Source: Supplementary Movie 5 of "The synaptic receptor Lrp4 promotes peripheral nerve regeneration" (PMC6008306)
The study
The authors cut single spinal motor nerves in living zebrafish larvae, 5 days after fertilization, with a laser, film the regrowth, and test what the synaptic receptor Lrp4 does in it. Schwann cells are the glia that run along these nerves.

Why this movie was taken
It shows a nerve in an lrp4 mutant (labelled lrp4-/-); a companion movie shows a wild-type sibling. All motor neurons express GFP (green, motor axons) and Schwann cells express mRFP (magenta, Schwann cell membranes). Single panel, lateral view; the nerve runs from the top of the image downwards, ventrally, and after the cut the proximal stump is at the top. The movie opens with a pre-lesion image, followed by a time lapse from about 7 h to about 19 h after transection. The printed clock is in minutes and reads 1110 min in the last frame. Scale bar 10 µm. Arrows were added by the authors.

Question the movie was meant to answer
In an lrp4 mutant, what do the Schwann cell membranes and the motor axons look like after the nerve is cut, and how, if at all, do they change over time?

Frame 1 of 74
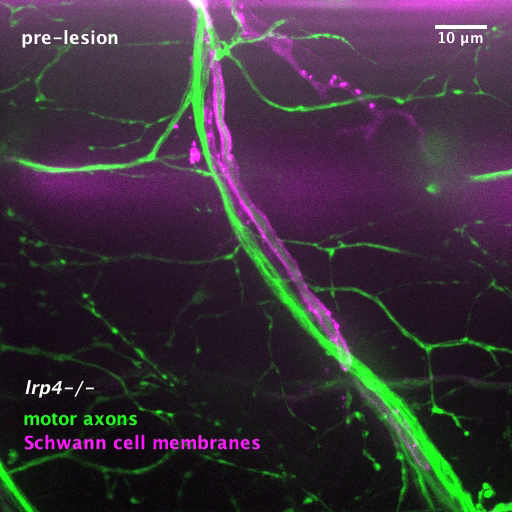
This spinal motor nerve is a living cable of many motor axons, whose cell bodies lie in the spinal cord and whose side branches reach out to trunk muscle. Schwann cells support the axons along the nerve. After a cut, the severed distal axons normally fragment and are cleared, and Schwann cells change shape and help guide new growth from the proximal stump. Lrp4 is best known as the muscle receptor for agrin, which acts through MuSK to build neuromuscular synapses. This experiment asks whether the nerve and its glia also depend on Lrp4 during repair.

Before the cut, the mutant nerve looks intact. GFP-filled axons run unbroken and tightly bundled from dorsal to ventral, with continuous side branches. The beads on some fine branches are probably varicosities or terminals rather than degeneration, since the main bundle is smooth. Schwann cell membranes form long, nearly parallel lines hugging the axons, as expected for elongated glia seen edge-on, and fainter membrane continues ventrally among the axons. A beaded mRFP-positive process off the dorsal nerve may belong to another labelled glial cell. So loss of Lrp4 has not prevented this nerve from forming or acquiring Schwann cells, and later changes can be judged against this baseline.

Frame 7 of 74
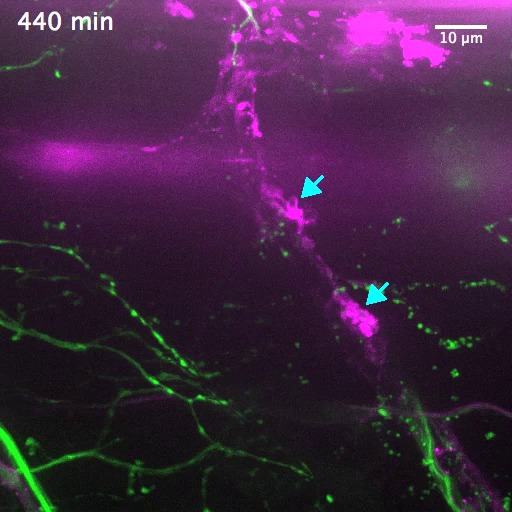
By 440 min after transection, the severed axons have largely degenerated and the Schwann cells have lost their elongated form. The distal bundle is gone along most of the nerve path, and its side branches are reduced to rows of GFP-positive beads, the fragments left by Wallerian degeneration. A smooth strand persists ventrally. Cut motor axons in this preparation usually begin to fragment 151–210 min after injury [PMC7957880], so these are probably axons the laser spared, or axons that join from a neighbouring nerve. The neighbouring nerve and its branches remain intact, so the loss is specific to the cut nerve. The proximal stump carries only a short, thin process, possibly an early sprout.

Schwann cell membranes still trace the old route, but as irregular clumps (arrows) joined by thin, faint stretches. The cells have probably retracted or rounded after losing axon contact, and may be taking up debris. Wild-type Schwann cells also change shape after axon loss, so this alone does not reveal an Lrp4 defect; the test is whether they recover. The large mRFP-bright masses beside the stump are of uncertain identity, perhaps damaged cells or debris.

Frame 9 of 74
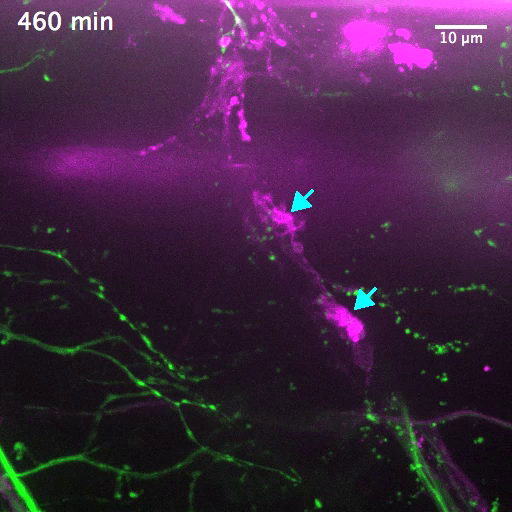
The Schwann cells remain disorganised over these 20 minutes but are still remodelling their membranes, so they are probably alive rather than inert debris. The cell at the upper arrow reshapes its short projections while its body stays at the same place along the nerve path. The lower clump becomes slightly more compact and tapered, still joined to the upper one by a thin membrane strand. Dorsally, the faint membrane link toward the stump is harder to follow, perhaps because a fine process withdrew or left the focal plane.

The GFP-positive sprout keeps its reach, about 9 µm below the stump's main fork and ending in a small hook, but its shaft changes from a thin continuous thread at 450 min to beads with a bright swelling at 460 min. The axon is probably moving cytoplasm or membrane along a probing process rather than withdrawing it. No axon has crossed the gap. GFP-positive fragments persist beside the glia and along the lost branches, so clearance is incomplete and slow on this timescale.

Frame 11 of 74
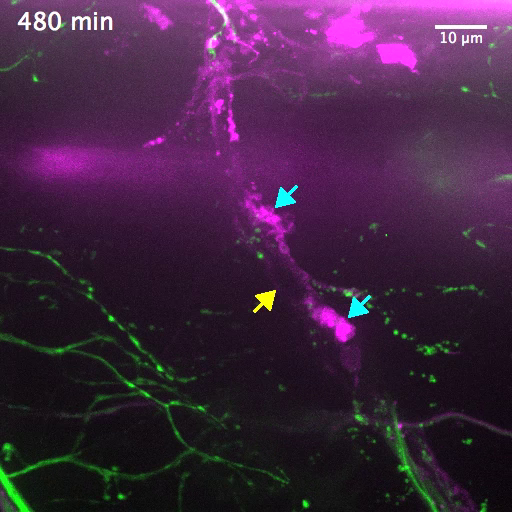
A second, fainter strand of Schwann cell membrane runs beside the one that joins the two clumps and is now easier to follow, ventrally to the newly added arrow. It was already just detectable at 440 min and brightens gradually to about 470 min, so it is probably the other edge of the old tube-like sheath, or a slow extension along it, rather than a process newly thrown out. It carries no visible GFP, as expected where the axons have gone. The track between the clumps is thus thin and patchy, but not reduced to a single thread.

The lower Schwann cell keeps drawing its membrane into a compact, lobed clump, so neither cell has recovered its elongated form. Faint membrane is again visible between the stump and the upper cell, which favours a change of focus over withdrawal.

The upper part of the GFP-positive sprout at the stump thickens and brightens, while its faint tip stays level with where it was at 440 min. The axon is consolidating a process it already had rather than advancing, and it remains far above the denervated path, where axon fragments persist.

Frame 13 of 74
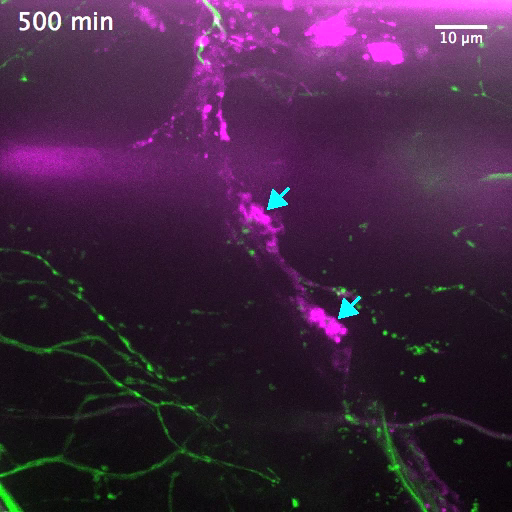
The faint second membrane strand between the two Schwann cells persists, as bright at 490 and 500 min as at 480 min although the authors' arrow is gone. Without any GFP-labelled axon along it, it is probably a stable remnant or edge of the old glial sheath, and not a brief probing process.

The upper Schwann cell keeps reshaping the short, curved projections around its body, while the lower one stays compact and lobed. Both remain in place and joined by thin membrane, so this activity has not restored their elongated form.

GFP now fills the sprout almost continuously, and its bright part extends about 2 µm to a small bend at the end. The tip still lies no further ventral than it did at 440 min, so the axon is stabilising and refilling an existing probe rather than making net growth. It is still far from either cell, and axon fragments persist along the path.

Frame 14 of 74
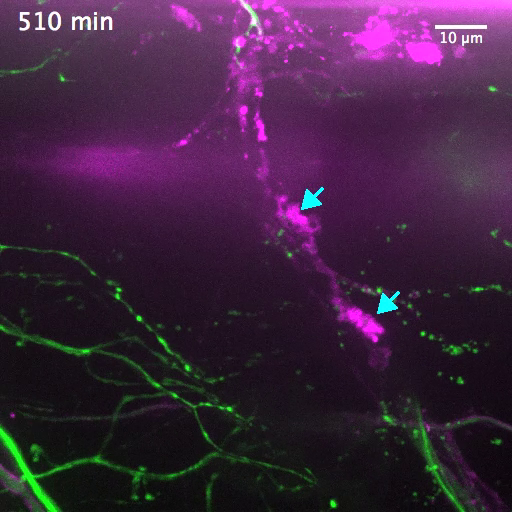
The Schwann cells stay at their posts and keep reworking their membranes without re-elongating. The whole field, intact neighbouring axons included, has shifted by several micrometres, so this is movement of the fish or the stage and not glial migration. At the upper cell, a curved projection on its flank now looks like a nearly closed loop, probably ruffling or a fold, though engulfment is possible; no GFP-positive fragment is visible inside it. The faint membrane below the lower cell appears rounder, perhaps a swelling or bleb, but it is too dim to be sure. Membrane toward the stump is easier to trace, supporting a surviving thin connection.

The shift also brings the neighbouring uncut nerve further into view, where mRFP-positive membrane lies along a thick axon bundle. This suggests that Schwann cells in this mutant can stay extended where axons persist, so the clumping follows axon loss.

The sprout shows no clear advance, and axon fragments remain.

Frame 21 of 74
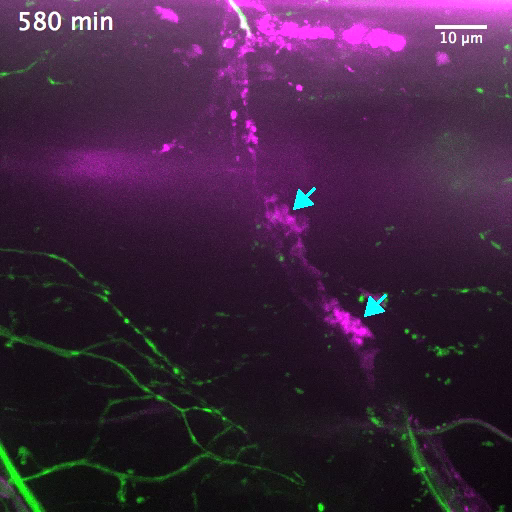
The Schwann cells are loosening their clumped membrane but still not re-elongating over these 70 minutes. The upper cell's compact, bright body gives way to a more open cluster of lobes and folds, and the lower cell turns granular. Both keep their places along the denervated path, and two thin, roughly parallel membrane strands still run between them. This could be membrane redistributing, or early fragmentation; bleaching may add to the dimming. Below the lower cell, the rounded membrane noted earlier becomes a tapered process pointing ventrally toward the surviving distal strand, so it is probably a live extension rather than a bleb.

Debris clearance continues slowly: fewer GFP-positive fragments lie beside the upper cell, and some beads on the nearby side branch are now fewer, larger spots next to mRFP-positive membrane, perhaps gathered or taken up.

The stump has lost ground. The GFP-positive sprout shortens step by step from 520 min, thins to a faint thread by 560 min and by 580 min is a dim stub, having given up about 5 µm. This gradual loss from the tip is what a retracting axon would show, although a focus change could contribute. The glia therefore still have no regrowing axon to follow.

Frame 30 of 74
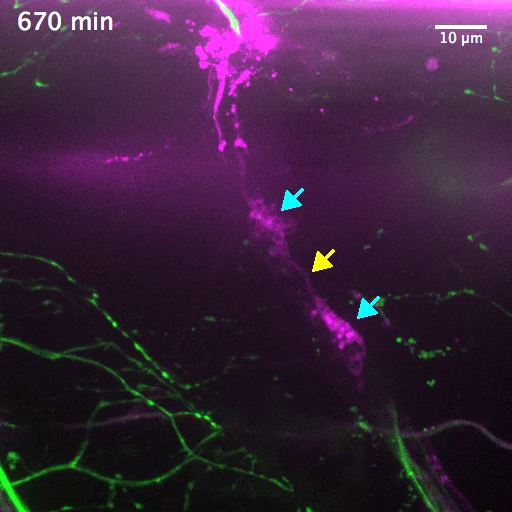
The link between the two Schwann cells is thinning, so the glial track is losing membrane instead of recovering. At 600 min two roughly parallel strands still join the clumps. From 610 to 640 min, near the newly added arrow, the second one fades or merges, and by 670 min the link is a single fine thread, perhaps drawn out as each cell pulls membrane toward its body. The upper cell keeps rearranging its open folds. The lower one tapers toward the thread and opens into rings ventrally, possibly vacuoles or folded membrane. Fewer GFP-positive fragments remain beside the upper cell, so clearance continues.

At the stump, the elongated mRFP-bright mass shortens toward the axon end and by 660 min has become a lobed cluster. From about 640 min it sends a bright process ventrally, which advances several micrometres onto the beaded membrane already lining the path. Such directed movement argues against my earlier reading of inert debris: this is probably a live cell, perhaps a Schwann cell or an mRFP-laden phagocyte.

The GFP-positive axons still end bluntly here, so this process extends ahead of any visible axon.

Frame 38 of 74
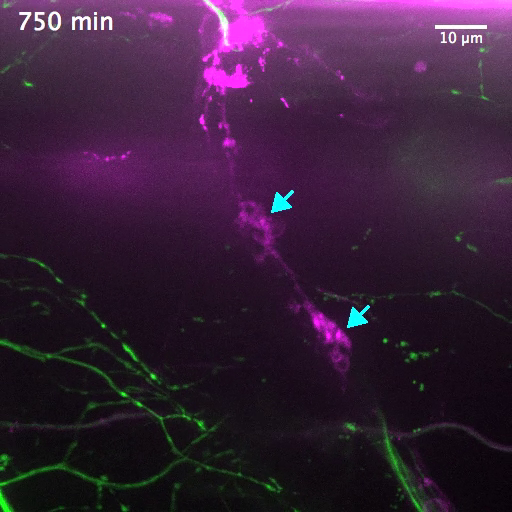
The mRFP-bright cell at the stump is behaving like a motile cell. By 710 min its ventral process has thickened toward the body and lost its outer part, leaving beads on the path. It puts out fine radiating projections from about 690 to 720 min, and by 750 min a compact mass sits just ventral to the axon end, while another bright body remains beside the stump. This suits one or more phagocytes carrying mRFP debris, though a remodelling Schwann cell remains possible. GFP-positive axons show at most a 1–2 µm advance and do not cross the gap.

Along the denervated path, the Schwann cells open further into rings and folds without re-elongating. The thread between them persists and is clearer from about 680 min, so the two cells remain connected even though their membrane stays thin.

Beside the lower cell, a GFP-positive side branch becomes more continuous and its tip lies roughly 8 µm closer to the old nerve path, with mRFP membrane near its end. It is probably a collateral sprout from a neighbouring uncut nerve, although refocusing could contribute.

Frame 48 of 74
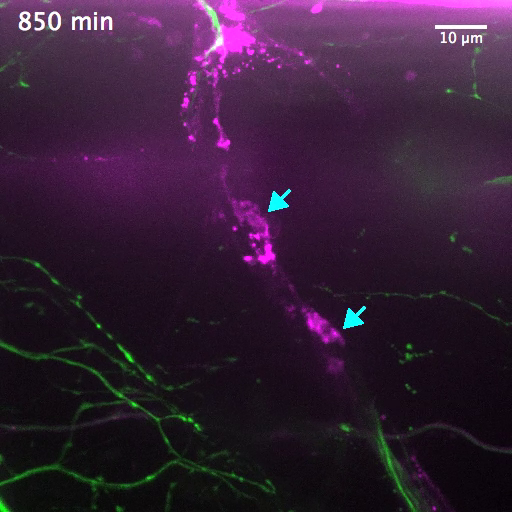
The mRFP-laden material at the stump is being redistributed, and some has probably been carried down to the upper Schwann cell by a phagocyte. The compact mass below the axon end is still there at 830 min. At 840 min a bright granular group lies partway down, on a beaded membrane strand, and by 850 min very bright granules sit at the ventral end of the upper cell, about 45 µm from where the mass was, while puncta remain near the stump. Movement over that distance in 20 minutes fits a migrating, debris-filled phagocyte. The granules far outshine the Schwann cell's own membrane, so simple local clumping is less likely, though a second phagocyte or fragmentation of this cell remains possible.

The Schwann cells still do not re-elongate. The lower cell's ventral rings collapse into a dim, rounded patch nearly detached from its body, and the thread between the cells grows faint and patchy.

Axons meanwhile reach this glia from the side: by 780 min the GFP-positive collateral branch extends onto the thread joining the two cells. At the stump, a short GFP-positive side sprout appears, with a hint of faint GFP along a beaded mRFP strand about 7 µm from the main membrane track. That offset lies within the width of the intact nerve, so the sprout is probably following an old nerve edge. None crosses the gap.

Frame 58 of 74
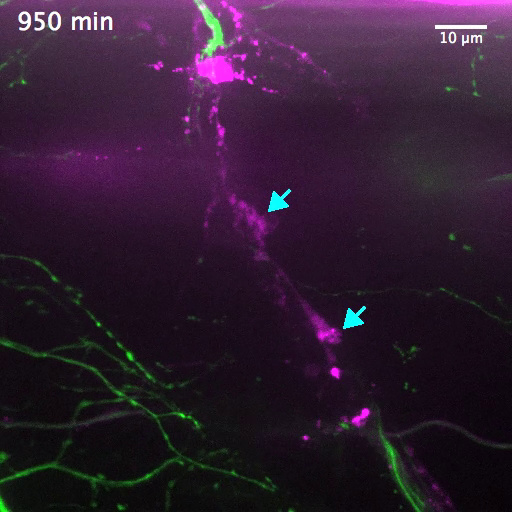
Axons at the stump are regrowing, and the faint sprout noted at 850 min becomes clear. From 870 to 920 min, thin GFP-positive sprouts follow the mRFP-beaded strand for roughly 20 µm, stopping short of the upper Schwann cell. This strand bows away from the brighter membrane track but stays within the former width of the nerve, so the axons are probably using old nerve membrane as a guide rather than straying. By 950 min they are dimmer but still present, while the stump bundle is thicker and brighter. The large mRFP-bright mass beside the stump moves ventrally to just below it, again putting out radiating projections, as a motile phagocyte would.

The bright granules leave the upper Schwann cell by 860 min, pass the lower cell and reach the surviving distal strand by 950 min, just over 40 µm in all. The Schwann cells stay behind, so the granules are probably cargo of a separate, debris-laden phagocyte, and local fragmentation is now unlikely.

The upper cell stays folded, with a beaded side process appearing beside it from about 900 min. The lower one tapers along a clearer thread, a partial stretch at most.

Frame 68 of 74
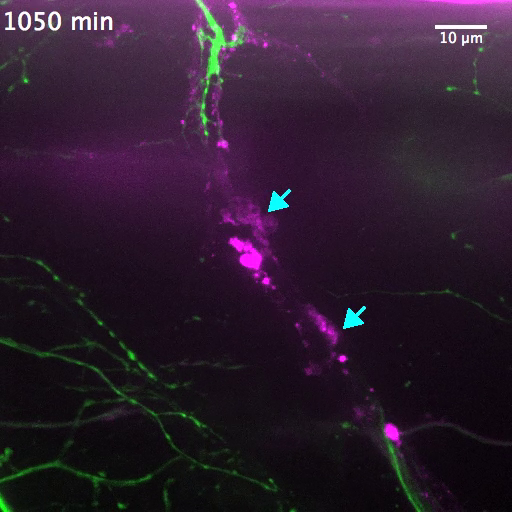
The regrowing axons have entered the gap in force, while the Schwann cells ahead of them remain disorganised. From about 1000 min, just after the mRFP-bright mass leaves the stump, a strongly GFP-positive sprout emerges and thickens. By 1050 min its tip lies about 18 µm beyond the former blunt end and roughly 15 µm short of the upper Schwann cell. It runs only a few micrometres from the beaded membrane of the old path, and the thinner sprouts persist beside it. At 1050 min a faint GFP-positive segment also appears to one side of the nerve, in line with the severed side branch that once ran there; it may be an axon starting along that old branch route. The mass may have blocked the axons, or merely hidden them.

The mass is caught on the move: below the stump at 980 min, drawn out along the nerve path onto the upper Schwann cell at 990 min, and gathered around that cell's ventral side at 1000 min, about 45 µm from where it started. The smaller granules move dorsally, then return to the distal strand. Both behaviours suit patrolling phagocytes.

The upper Schwann cell becomes dimmer and more diffuse and the lower one stays granular; neither re-elongates.

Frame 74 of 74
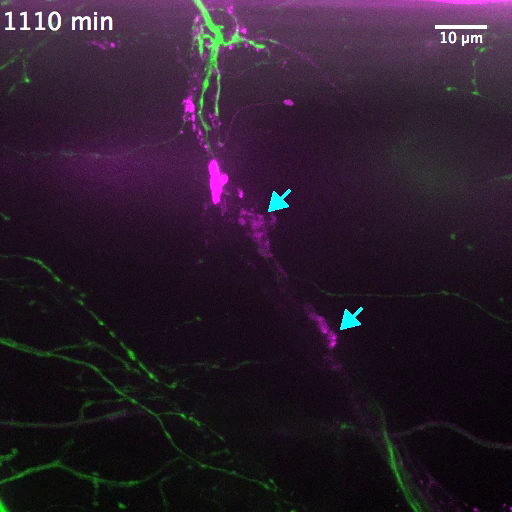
The regrowing axons are both branching and advancing, and the Schwann cells end the movie still disorganised. By 1110 min the main GFP-positive sprout has a second, roughly parallel branch, and a very thin leading process runs about 12 µm beyond its bright tip, to within about 5 µm of the upper Schwann cell. This process is absent at 1090 min, so it grew quickly or had been too dim to see. A thin axon also turns off sideways: from 1060 min GFP-positive segments appear between the nerve and a more distant GFP-positive fibre, and by 1110 min they form a continuous line. It follows the course of a side branch lost after the cut, so an axon is probably reinnervating that branch, though growth could have come from either end. Another sprout lengthens sideways from the stump. No stump axon has visibly reached the distal strand, and the collateral branch on the far side keeps its contact with the membrane joining the two Schwann cells.

The mRFP-bright mass shuttles between the upper cell and the link below it, then moves about 17 µm dorsally after 1100 min to lie over the thin leading axon; the smaller granules leave along the distal strand by 1080 min. With them gone, the upper cell's lobed membrane is plainly separate, supporting independent, probably phagocytic, cells. A dim thread links it to the tapered lower cell.

So over 18.5 h these mutant glia persist and remodel without re-elongating, consistent with a role for Lrp4 in glial recovery; that needs the wild-type comparison.

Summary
A motor nerve is a partnership: axons conduct signals from spinal cord to muscle, while Schwann cells extend along them and normally help guide repair. Before the cut, this lrp4 mutant nerve had continuous, bundled axons and long Schwann cell membranes. By 440 min after transection, most severed axons had fragmented or been cleared, and two Schwann cell regions along the old path had become irregular clumps joined by thin membrane. From 440 to 1110 min, these cells stayed in place and reshaped folds, lobes and short processes, while the two strands between them thinned to a fine thread; they did not recover their elongated form. GFP-positive debris slowly diminished, while very bright mRFP-positive bodies, probably phagocytes, moved up and down the path, covering about 45 µm in 10–20 minutes. The stump made a short sprout that retracted by 580 min, sent thin sprouts about 20 µm along old nerve membrane at 870–920 min, and grew strongly from about 1000 min. By 1110 min these axons had branched, one thin process had come within about 5 µm of the upper Schwann cell, and another axon had probably rejoined a former side-branch route. None visibly reached the distal strand.

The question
After transection, mutant Schwann cell membranes change from long, nearly parallel lines (frame 1) to irregular clumps (frames 7 and 11), and remain disorganised. They open into folds and granules (frames 21 and 48) and tapered forms (frame 74), and their dimming may include bleaching. Motor axons fragment distally, leave a blunt stump (frame 21), then regrow as branched sprouts that enter the gap but do not visibly bridge it (frames 68 and 74). In the companion wild-type nerve, the membranes are also clumped and granular at 550–590 min, but thin parallel strands then form between the remaining clumps as axons grow through, from about 630 min on; the mutant nerve shows no such recovery by 1110 min. The movie clearly describes this nerve, but answers only partly whether Lrp4 is responsible, because it is one nerve beside one control. Wild-type glia are also disorganised before axons arrive, and here the stump axons never reached these Schwann cells, so lack of axon contact could itself explain the missing recovery. More nerves, filming past axon arrival (wild-type nerves normally regain their form by 48 h [PMC7957880]) and glia-specific loss or rescue of Lrp4 would separate these.

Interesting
1. Strong axon growth began around when the large mRFP-bright mass left the stump (980–1000 min). A phagocyte may have blocked or prepared the path, or merely hidden the axons; thin sprouts had already passed this region before. Macrophages are known to enter cut zebrafish motor nerves even without Schwann cells [PMC7957880], but the cell identity here is only probable; a macrophage reporter and macrophage ablation would test both.

2. A GFP-positive side branch near the lower Schwann cell became continuous and reached the membrane joining the two Schwann cells by 780 min, long before any stump axon came near. It may be a collateral sprout from an uncut nerve attracted by denervated muscle or glia. Its contact did not restore the glia, although a single thin branch may be too little. I am moderately confident, as focus changes could contribute; single-neuron labelling and three-dimensional tracing would show its origin.

3. A ventral GFP-positive strand stayed smooth and continuous to 1110 min, long after other severed axons fragmented. The wild-type companion keeps similar strands in the same region, so this is not a sign of slowed degeneration in the mutant and suggests spared axons or axons from another nerve. Its persistence is clear, its source uncertain; photoconverting neighbouring neurons or recutting the strand could identify it.

